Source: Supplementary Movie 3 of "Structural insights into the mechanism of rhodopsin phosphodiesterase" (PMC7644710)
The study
The authors examine the structure of Rh-PDE, a light-regulated enzyme from the choanoflagellate Salpingoeca rosetta. It has a membrane-embedded rhodopsin domain joined by a 76-residue linker to a phosphodiesterase (PDE) domain that hydrolyses cAMP and cGMP. They use crystal structures, mutants, modelling and high-speed atomic force microscopy (HS-AFM).

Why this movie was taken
To view the purified full-length protein directly, as single particles on a mica surface in buffer at room temperature; no cells are present. HS-AFM was run in tapping mode. There is no fluorescent marker: the black-to-orange-to-white scale presumably shows height, brighter being taller (no height scale is given). Samples were imaged either in detergent (DDM) or reconstituted in soybean lipid; which one this movie shows, and whether it was illuminated, is not stated. Images were background-subtracted and noise-filtered. One panel; the printed clock runs from 0 to 7.5 s over 76 frames (about 0.1 s per frame). Scale bar 10 nm.

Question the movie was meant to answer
What do individual full-length particles look like on the surface, and how, if at all, do their shape, height and position change over time?

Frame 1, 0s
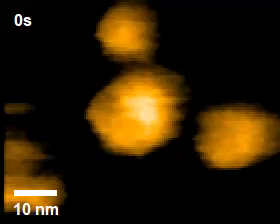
Rh-PDE couples light sensing to second-messenger breakdown: retinal in the membrane-embedded rhodopsin absorbs a photon, and the change is thought to pass through the 76-residue linker to the PDE domain, which hydrolyses cGMP and cAMP. In earlier cell assays light raised that activity only about 1.4- to 1.6-fold (PMC7590022). PDE domains of this family commonly pair, so a full-length particle may be a dimer, with two rhodopsins in detergent or lipid and two catalytic domains beside them. Here the tip asks how mobile that assembly is; it reads out shape and height, not catalysis.

At the start, the proteins sit on mica as separate, compact particles. The central one is largest, roughly 20-22 nm across including tip broadening, with a tall, off-centre summit on a lower shoulder. That asymmetry could be one domain standing above the rest, but a dimer, a larger cluster or bound detergent or lipid could also produce it. Two neighbours, about 14 nm and 17-18 nm across, are lower and smoother, so they may differ in orientation or oligomeric state. A further body at the left edge is cut off by the image border; its lower lobe is solid, while its upper lobe is broken into streaks, suggesting weakly held protein moving between scan lines or intermittent tip contact. One frame cannot show domain motion or a light response.

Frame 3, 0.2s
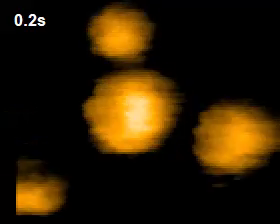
The large central particle holds its place while its top surface fluctuates, as might be expected if a flexibly tethered domain moves over a more firmly adsorbed base. Its summit is irregular at first, compact at 0.1 s, then drawn out into a ridge about 9 nm long on a persistent lower shoulder. The 76-residue linker could allow such motion, but the whole particle rocking on mica or varying tip contact could reshape the summit equally well, and three scans cannot identify which domain is tall. Thermal motion is enough to explain this, so it need not be a light response.

The two neighbours stay put and lower than the central particle; the faint material between the upper one and the centre does not establish a lasting contact. The body at the left edge keeps a solid lower lobe, but the image border advances about 3 nm across it and hides its outer part. Its upper lobe also fades just inside the border; loosely held material could do this, but so could poor tip tracking there, so a loss from the surface is not shown.

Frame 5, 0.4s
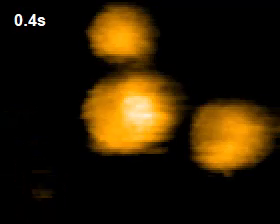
The central particle stays anchored while its summit, still elongated and now two-lobed at 0.3 s, becomes compact again at 0.4 s. This return favours reversible fluctuation over progressive unfolding or disassembly, but still cannot separate linker-permitted domain motion from rocking or tip effects. The right neighbour's highest region also shifts without a clear change of place. Low material persists between the upper and central particles, though tip broadening could bridge so narrow a gap.

The body at the left edge is mostly going out of view rather than clearly leaving the mica. It is still a rounded, lower particle at 0.3 s, and the image border advances about 4 nm over it in these two scans. By 0.4 s the rim still in view has dropped to two faint streaks, more than the border alone would remove, so the body may also have slid outward or been poorly tracked by the tip at the image edge. Desorption is possible but not shown, and none of this reports enzyme activity.

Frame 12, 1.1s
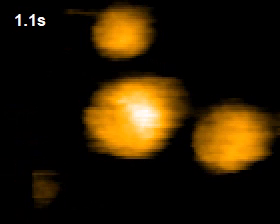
The large particle keeps exploring different surface shapes while its base stays attached. Its summit goes from compact to a slanting ridge by 0.6 s, broadens into an irregular, lobed top at 0.8 s, gathers again by 0.9-1.0 s, then regains a slanted crest at 1.1 s. Similar shapes recur without a steady trend, as expected if thermal motion moves the assembly among several arrangements. Linker flexibility could permit this, but rocking or motion during a scan could too.

The low material between the upper and central particles thins and is gone by about 1 s, leaving a clear gap. It was therefore not a stable link; mobile detergent, lipid or protein, or a small shift between the particles, could explain it.

A low rim of the left-edge body is visible from 0.5 s and grows by 1 s as the image border backs off by about 1 nm, so part of the body is still on the surface and mostly lies out of view. Small low patches visit for single scans, one below the right neighbour at 0.5 s and one beside the upper neighbour at 0.9 s, so loosely held fragments of protein, detergent or lipid are moving over the mica.

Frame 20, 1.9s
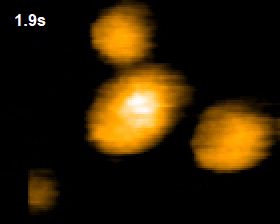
The central particle keeps fluctuating on its attached base, but now its whole outline changes as well as its top. The summit passes through two-lobed and broad forms, then at 1.9 s gathers into a compact peak nearer the upper neighbour, as the lower body becomes a slanted oval. A change involving both shoulder and summit could mean the whole assembly tilts or rearranges, rather than one linker-tethered domain moving alone, but distortion during a single scan could also contribute.

Low material comes and goes in the gap to the upper neighbour from 1.4 s, clearing at 1.5 and 1.7 s, and nearly bridges it by 1.9 s, supporting a reversible approach or mobile material rather than a fixed link; tip broadening may exaggerate contact.

A small body, about 4-5 nm across, appears as fragments near the right neighbour at 1.2 s, rests against its lower side from 1.3 to 1.5 s, and is gone by 1.6 s. It is probably a briefly captured detergent, lipid or protein fragment, though a briefly exposed protein segment is possible. At 1.6-1.7 s low streaks return beside the upper neighbour, where a patch appeared at 0.9 s, so loose material visits that site repeatedly. The low left-edge rim persists, as expected of a body held mostly beyond the border.

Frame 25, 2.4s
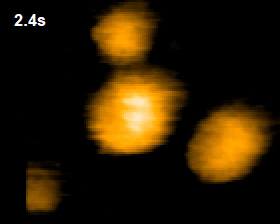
The central particle holds one arrangement for several scans and then leaves it quickly, as expected if it moves between semi-stable states. Its compact peak stays toward the upper neighbour from 1.9 to 2.3 s on a slanted body. By 2.4 s the peak is lower and drawn out into bands along the scan lines, and the body is rounder. The banding suggests the top moved while being scanned, so a mobile domain, rocking of the whole particle or uneven tip contact all remain possible.

The right neighbour gradually becomes a slanted oval, its lower end extending about 2 nm as its outer side draws in. The other two particles keep their places, so this is not image drift; the particle probably pivoted or slid on mica, although internal rearrangement could contribute.

Low material still spans the narrow gap to the upper neighbour, making this proximity longer-lived than before, though still not proof of binding. The left-edge remnant enlarges at 2.3-2.4 s with streaky margins, consistent with loosely held material.

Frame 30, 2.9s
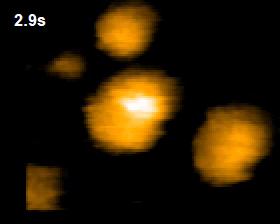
A small mobile body has joined the scene, probably diffusing along the mica before being briefly held. It appears as a fragment at the left border at 2.7 s, at a site where low patches had already flickered at 0.9 and 1.6-1.7 s, so it may be a returning visitor. At 2.8 s it is broken up, with a faint tail reaching toward the central particle, and by 2.9 s it is a compact, separate body about 6-8 nm across and much lower than the full particles. Its entry from the border argues against a domain shed by the central assembly, but its identity (protein fragment, detergent or lipid) is unknown.

The central particle's summit stays drawn out until 2.6 s, becomes taller at 2.7 s, spreads at 2.8 s, then gathers into a high peak at 2.9 s. Height as well as position therefore fluctuates on a retained base, as linker-permitted domain motion or whole-particle rocking could produce.

The right neighbour rounds up at 2.8 s but is an elongated oval again at 2.9 s, so its slanted shape comes and goes between single scans. The material toward the upper neighbour thins from 2.7 s, returns faintly, and leaves a clear gap by 2.9 s, again arguing against stable binding.

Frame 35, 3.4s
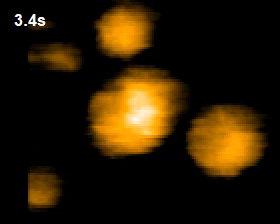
The central particle drops quickly out of its tall state and settles into a broader one, which fits the earlier idea of semi-stable arrangements. Its high peak at 2.9 s is lower and split into two lobes by 3 s, and the summit stays broad through 3.3 s. By 3.4 s it is an elongated, uneven crest, highest farther from the upper neighbour, with a dip marking it off from the lower shoulder. This would suit a mobile domain beside a steadier one, but rocking of the whole particle could do the same.

The small body is held longer than I expected, staying near the upper neighbour throughout. It repeatedly trails toward the left border and looks forked at 3.3 s, so it is probably flexible or only loosely held; movement during a scan could also draw it out.

Low material bridges the central and upper particles at 3.1 s, but a gap has reopened by 3.3 s, again transient. The right neighbour becomes rounder as its lower end draws in, probably by pivoting or rearranging on mica.

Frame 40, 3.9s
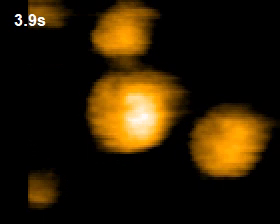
The small mobile body slides around the upper neighbour without staying attached, as expected of something only weakly held on mica. It becomes compact at 3.5 s, comes almost up to that particle's flank at 3.6 s, then backs away and becomes streaky at 3.7 s. By 3.9 s a similar low body lies farther along the left border, probably the same one, though the clock label hides part of it. So close an approach without capture argues against strong affinity, whether it is protein, detergent or lipid.

The central particle's crest gathers briefly at 3.6 s, then is tall over a wider area from 3.7 to 3.9 s while the shoulder fills out and the base becomes rounder. This could be another semi-stable arrangement, with a domain raised or the whole assembly tilted.

Low material to the upper neighbour returns faintly at 3.7 s, thins, then clearly bridges the gap at 3.9 s, still intermittent. The right neighbour keeps its place, with only its outer edge drawn out.

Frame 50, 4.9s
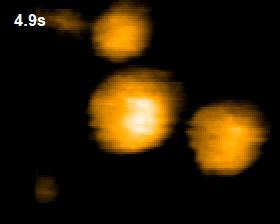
The central Rh-PDE particle now keeps returning to one arrangement, which strengthens the case for semi-stable states. Its summit is mostly a curved, two-lobed ridge on the shoulder, becoming more compact at 4.2 s and lower at 4.5-4.6 s. At 4.7 s it briefly gathers into a taller peak nearer the upper neighbour while the body becomes a slanted oval, yet by 4.9 s ridge and rounder outline are back. The two lobes could be paired domains of a dimer, but that is a guess; because outline and summit change together, whole-particle tilt or motion during the scan remains possible.

The small body repeatedly touches or nearly touches the upper neighbour's flank, at 4.1, from 4.3 to 4.6 and at 4.9 s. I underestimated its retention: weak binding or even a flexible tether to that particle is plausible. Material in the gap to the central particle clears by about 4.5 s. The rim of the left-edge body shrinks and becomes lower as the image border creeps about 2 nm farther over it; being covered explains much of this, so the change does not show that the body is leaving.

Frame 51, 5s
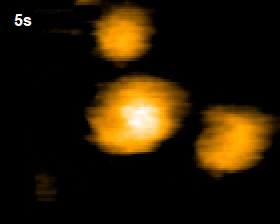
The central Rh-PDE particle slips out of its recurring arrangement within one scan, so that state is favoured but not locked. Its curved, two-lobed ridge contracts into a shorter, slightly taller summit with two small peaks, while the body becomes a slanted oval and the shoulder away from the upper neighbour fills out. Because base and summit change together, the whole assembly tilting or rearranging fits at least as well as one linker-tethered domain moving alone.

The right neighbour also becomes slanted: its upper part moves about 2 nm outward, widening the gap to the central particle, while its lower end stays near its place. The upper neighbour does not follow, so pivoting on mica or internal rearrangement is likelier than drift.

The small body beside the upper neighbour breaks into faint streaks, with a low fragment at the top border, so it probably moved during the scan; this weakens the tether idea without excluding it. The left-edge body shows only a faint, streaky rim, since most of it lies beyond the image border; the tip may simply be grazing its edge.

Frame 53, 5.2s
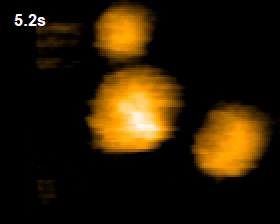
The central Rh-PDE particle rearranges in two steps on a base that stays put, consistent with thermal motion of a flexible assembly. At 5.1 s the twin peaks merge into one compact summit, with a lower lobe trailing away from the upper neighbour. By 5.2 s the top is a slanting ridge about 10 nm long, highest at the end away from that neighbour. Slanted ridges appeared earlier, so this probably revisits a known arrangement. The body also grows rounder, extending about 2 nm toward the upper neighbour, so tilt of the whole particle remains as plausible as domain motion on the linker. The jagged scan lines suggest it was moving while imaged.

Low material partly refills the gap to the upper neighbour at 5.2 s after a clear gap at 5.1 s. The small body regathers at the left border, then breaks into streaks: it was mobile, not lost. The right neighbour keeps its slant, its upper inner corner drawing in. The left-edge remnant persists faintly.

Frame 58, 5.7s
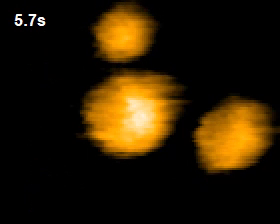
The central Rh-PDE particle keeps its tall part on the same side of a lower, persistent shoulder, so one arrangement is favoured while its details fluctuate. The slanting ridge fills out into a broad summit of about the same peak height at 5.3 s, shortens and lowers at 5.4 s as the body becomes a slanted oval, draws out into a two-lobed crest at 5.5 s with the lobes about 5 nm apart, then gathers again by 5.7 s. A mobile domain beside a steadier one would fit, but whole-particle rocking is not excluded.

The right neighbour lengthens at 5.3 s, stands more upright at 5.6 s, and slants again by 5.7 s, ending about 1.5-2 nm farther up. The central and upper particles keep their places within about 0.5 nm, so this is probably sliding or pivoting on mica rather than drift, although its position also jitters by about 1 nm between scans.

The small body trails toward the central particle at 5.4 s, shrinks to a streak, and is gone by 5.7 s; desorption or movement out of view is likely. The rim of the left-edge body flickers out too, but the image border has advanced to its farthest point and now covers nearly all of it. The gap to the upper neighbour clears by 5.5 s.

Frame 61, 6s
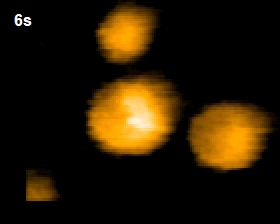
The central Rh-PDE particle keeps its tall part on the same side of the lower shoulder, which supports a favoured arrangement with fluctuating detail. Its summit broadens at 5.8 s, gathers into a sharper peak at 5.9 s, then becomes a hooked, two-part ridge at 6 s as its flank draws back in. Paired domains could give two parts, but a single domain or the whole particle moving during the scan could too.

At 5.9 s the central particle's flank draws out into a low tip that nearly reaches the right neighbour, then pulls back by 6 s. This could be a briefly exposed flexible segment, loose detergent or lipid, or tip drag; it is not evidence of binding. The right neighbour loses its slant and becomes rounder, so that change too was reversible.

The left-edge body comes back into view, as streaks at 5.9 s and solid by 6 s, as the image border retreats about 3 nm in one scan. Its return with the border suggests it stayed on the mica while covered, although the part already in view fills as well, so the tip probably tracks it poorly near the image edge or its rim had moved outward.

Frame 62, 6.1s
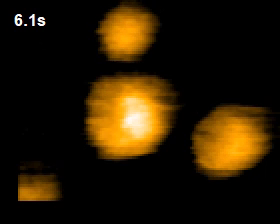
The central Rh-PDE particle gathers its raised part into a taller, more compact form without losing its attachment, another reversible fluctuation of the favoured arrangement. The hooked ridge of 6 s merges into one broad summit by 6.1 s, its outer end drawing back from the right neighbour while the lower shoulder persists on the opposite side. If the two parts were paired domains, they may have moved closer together or no longer be resolved separately; tilt of the whole assembly is equally possible, since the outline also changes.

The right neighbour becomes slanted again and its lower edge moves about 2 nm away from the upper neighbour, widening the gap to the centre. The upper neighbour does not follow, so pivoting or sliding on mica is likelier than drift alone. The faint material between the upper and central particles clears. The left-edge body remains, its lower part slightly taller but its top broken into streaks, so it is still loosely held; the receding border reveals some of the added area.

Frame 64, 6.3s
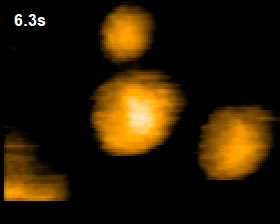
The body at the left edge is probably a particle, or a cluster, that has lain mostly beyond the border: as the border retreats another 3 nm it regains the outline it had at 0 s, a taller lower lobe with a low extension above. Its lower part becomes taller, and the streaky extension reaches about 10 nm farther up by 6.3 s. Some ground that was in view and bare at 6.1 s fills too, so loosely held protein, detergent or lipid may have moved there, unless the tip reads poorly close to the border.

The central Rh-PDE particle stays attached while its summit lowers and stretches into two parts at 6.2 s, then closes into a lower, broader top by 6.3 s. Its flank toward the upper neighbour extends as the body becomes a slanted oval, so whole-particle tilt remains as plausible as linker-permitted domain motion. Faint material returns to the gap there, again without a firm link.

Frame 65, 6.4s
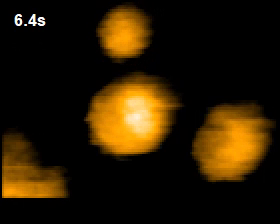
The central Rh-PDE particle draws back into a more compact form while its raised part partly divides again, so the broad top at 6.3 s was a brief excursion. By 6.4 s the summit is a slightly taller, upright ridge with a small peak between two lobes, still beside the same lower shoulder. The flank that had spread beyond the summit recedes by about 1-2 nm, more than the small sideways drift shared by all particles, leaving only a thin spur. Linker-permitted domain motion or tilt of the whole assembly could produce this; the lobes need not be separate domains.

The gap to the upper neighbour clears apart from a faint fringe on that particle, again arguing against a firm link. The right neighbour shows an abrupt step between its lower upper part and the rest, so it probably shifted or pivoted during the scan, although uneven tip contact could look similar. The left-edge body persists with a smoother extension, suggesting that its loose material is briefly steadier.

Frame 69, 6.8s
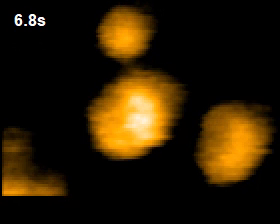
The central Rh-PDE particle switches reversibly between a two-part and a single-peaked top, strengthening the case for a few recurring arrangements. Its upright ridge separates into two lobes by 6.6 s, gathers into one compact, taller peak at 6.7 s, and is two-lobed again by 6.8 s, always beside the same lower shoulder. Two raised parts, perhaps paired domains, may move together and apart, but one domain moving during the scan or tilt of the whole particle could look the same.

The low flank beyond the summit spreads again from 6.5 s and stays extended, so its retraction at 6.4 s was brief. Faint material reaches the upper neighbour at 6.6 s, clears at 6.7 s and returns at 6.8 s, again too intermittent for stable binding.

The right neighbour loses its step at 6.5 s, becomes ragged, then ends as a slanted oval, consistent with rocking or pivoting on mica. The left-edge body becomes lower and its extension narrows, so its loose material is still rearranging.

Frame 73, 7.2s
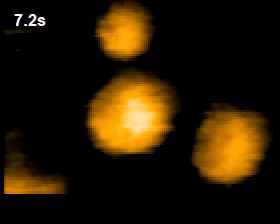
The central Rh-PDE particle cycles through several forms, each lasting about one scan, on a base that stays attached, so it is still fluctuating rather than settling or unfolding. The two-lobed summit becomes hooked and tallest on its outer side at 6.9 s, merges into one peak at 7 s, stretches into a lower ridge at 7.1 s, then gathers again by 7.2 s without regaining its full height. The flank beyond the summit draws back by about 2 nm in the last scan while the opposite shoulder stays. A mobile domain beside a steadier one would fit, but the outline changes too, so tilt of the whole assembly is not excluded.

Low material bridges the gap to the upper neighbour only at 7 s, again transiently. The right neighbour becomes rounder. The left-edge extension thins and fades while the lower body persists, as expected of loosely held material. Brief streaks near the left border at 7.2 s may be a mobile fragment returning, or just tip noise.

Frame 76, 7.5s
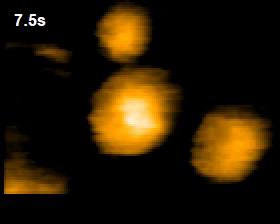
The central Rh-PDE particle ends the movie still attached and still fluctuating, with no lasting trend toward unfolding or disassembly. Its summit narrows at 7.3 s, divides into a tall peak and a lower lobe nearer the upper neighbour at 7.4 s, then rejoins as a tall, bent ridge by 7.5 s. The low flank beyond it spreads again by 7.3 s and stays out. These forms resemble earlier ones, which favours recurring arrangements. Linker-permitted domain motion could explain them, but so could whole-particle tilt, and nothing here ties them to light or catalysis.

The streaks at 7.2 s were probably a returning mobile fragment: low pieces scatter close to the upper neighbour at 7.3 s, shrink to a slanted strip at 7.4 s and regather by 7.5 s, without stable capture. Faint material nearly bridges the gap between the upper and central particles again. The right neighbour becomes slanted once more, consistent with pivoting on mica, while the left-edge body persists with loose, changing margins.

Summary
Rh-PDE couples a light-absorbing rhodopsin through a 76-residue linker to a domain that hydrolyses cGMP and cAMP. This movie shows how purified particles move, not how they signal.

The central particle, roughly 20-22 nm across including tip broadening, stays on mica throughout. Its summit lies about 1-2.5 nm to the same side of the particle's centre in every scan, beside a lower shoulder, but its form changes: compact at 0.1 s, a peak held near the upper neighbour at 1.9-2.3 s, banded at 2.4 s, tall at 2.9 s, a recurring two-lobed ridge around 4-5 s, switching between one and two parts at 6.6-6.8 s, and a bent ridge at 7.5 s. Its outline keeps some resemblance from one scan to the next, and similar forms recur without a trend toward unfolding, as expected of thermal motion among semi-stable arrangements.

Two lower neighbours also stay. The right one slants and rounds up from scan to scan and wanders 2-3 nm from the upper one and partly back; pivoting is possible, but its slant has little memory between scans. Low material bridges the gap to the upper neighbour only intermittently. Low patches flicker beside that neighbour at 0.9 and 1.6-1.7 s; a small mobile body is there from 2.7 s, disappears by 5.7 s, and similar pieces return after 7.2 s. The left-edge body fades and returns largely because the image border moves over it and back; its outline near the end resembles that at the start.

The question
The movie answers this partly. It clearly shows compact particles that hold their places within a few nanometres while their outlines and heights fluctuate reversibly over about 0.1-1 s. The central particle has a tall part beside a lower shoulder (0, 5, 6.1 and 7.5 s), and its summit changes height as well as shape (2.4 against 2.9 s; 6.6-6.8 s). The right neighbour changes from rounded to slanted (0 against 2.4 s). Scan-to-scan size changes are hardly shared between particles, so they are not mainly whole-image distortion; the slow shrinking of all three outlines after about 6 s is at least partly shared and probably an imaging effect.

It does not show which domain is tall, whether the particles are monomers, dimers or clusters, or whether linker motion, whole-particle tilt or movement during scanning causes the changes. With no height scale or stated illumination, it cannot reveal a light response.

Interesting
First, the central particle's summit repeatedly divides into two parts about 3-5.5 nm apart and merges (3, 4-5 and 6.6-6.8 s). In Supplementary Movie 1 of the same study, a particle shows two summits about 4.7 nm apart in nearly every scan, and in Supplementary Movie 2 a steady off-centre ridge stands on a rounded base about 15 nm across. A raised part on a lower base is therefore probably a common architecture, and paired domains are plausible, but confidence is low because one moving domain or tilt could look similar here. Imaging truncated or linker-shortened protein, with an antibody marking the PDE domain, would test this.

Second, the central particle is consistently taller than its neighbours, which lack a comparable summit. I am confident of the difference but not its cause: orientation, oligomeric state or bound lipid or detergent. Calibrated height and volume measurements across many particles, alongside mass photometry, could distinguish these.

Third, a small body lingers near the upper neighbour (2.9-5.2 s), and low material repeatedly bridges that neighbour and the central particle. Weak attraction is possible, but confidence is low: mica adhesion, detergent or lipid, and tip broadening could explain both. The scanning tip can itself pull contacts apart, even tight ones in another HS-AFM system (PMC7496922). Comparing contact times with random encounters at different salt, detergent and tip-force settings would help.

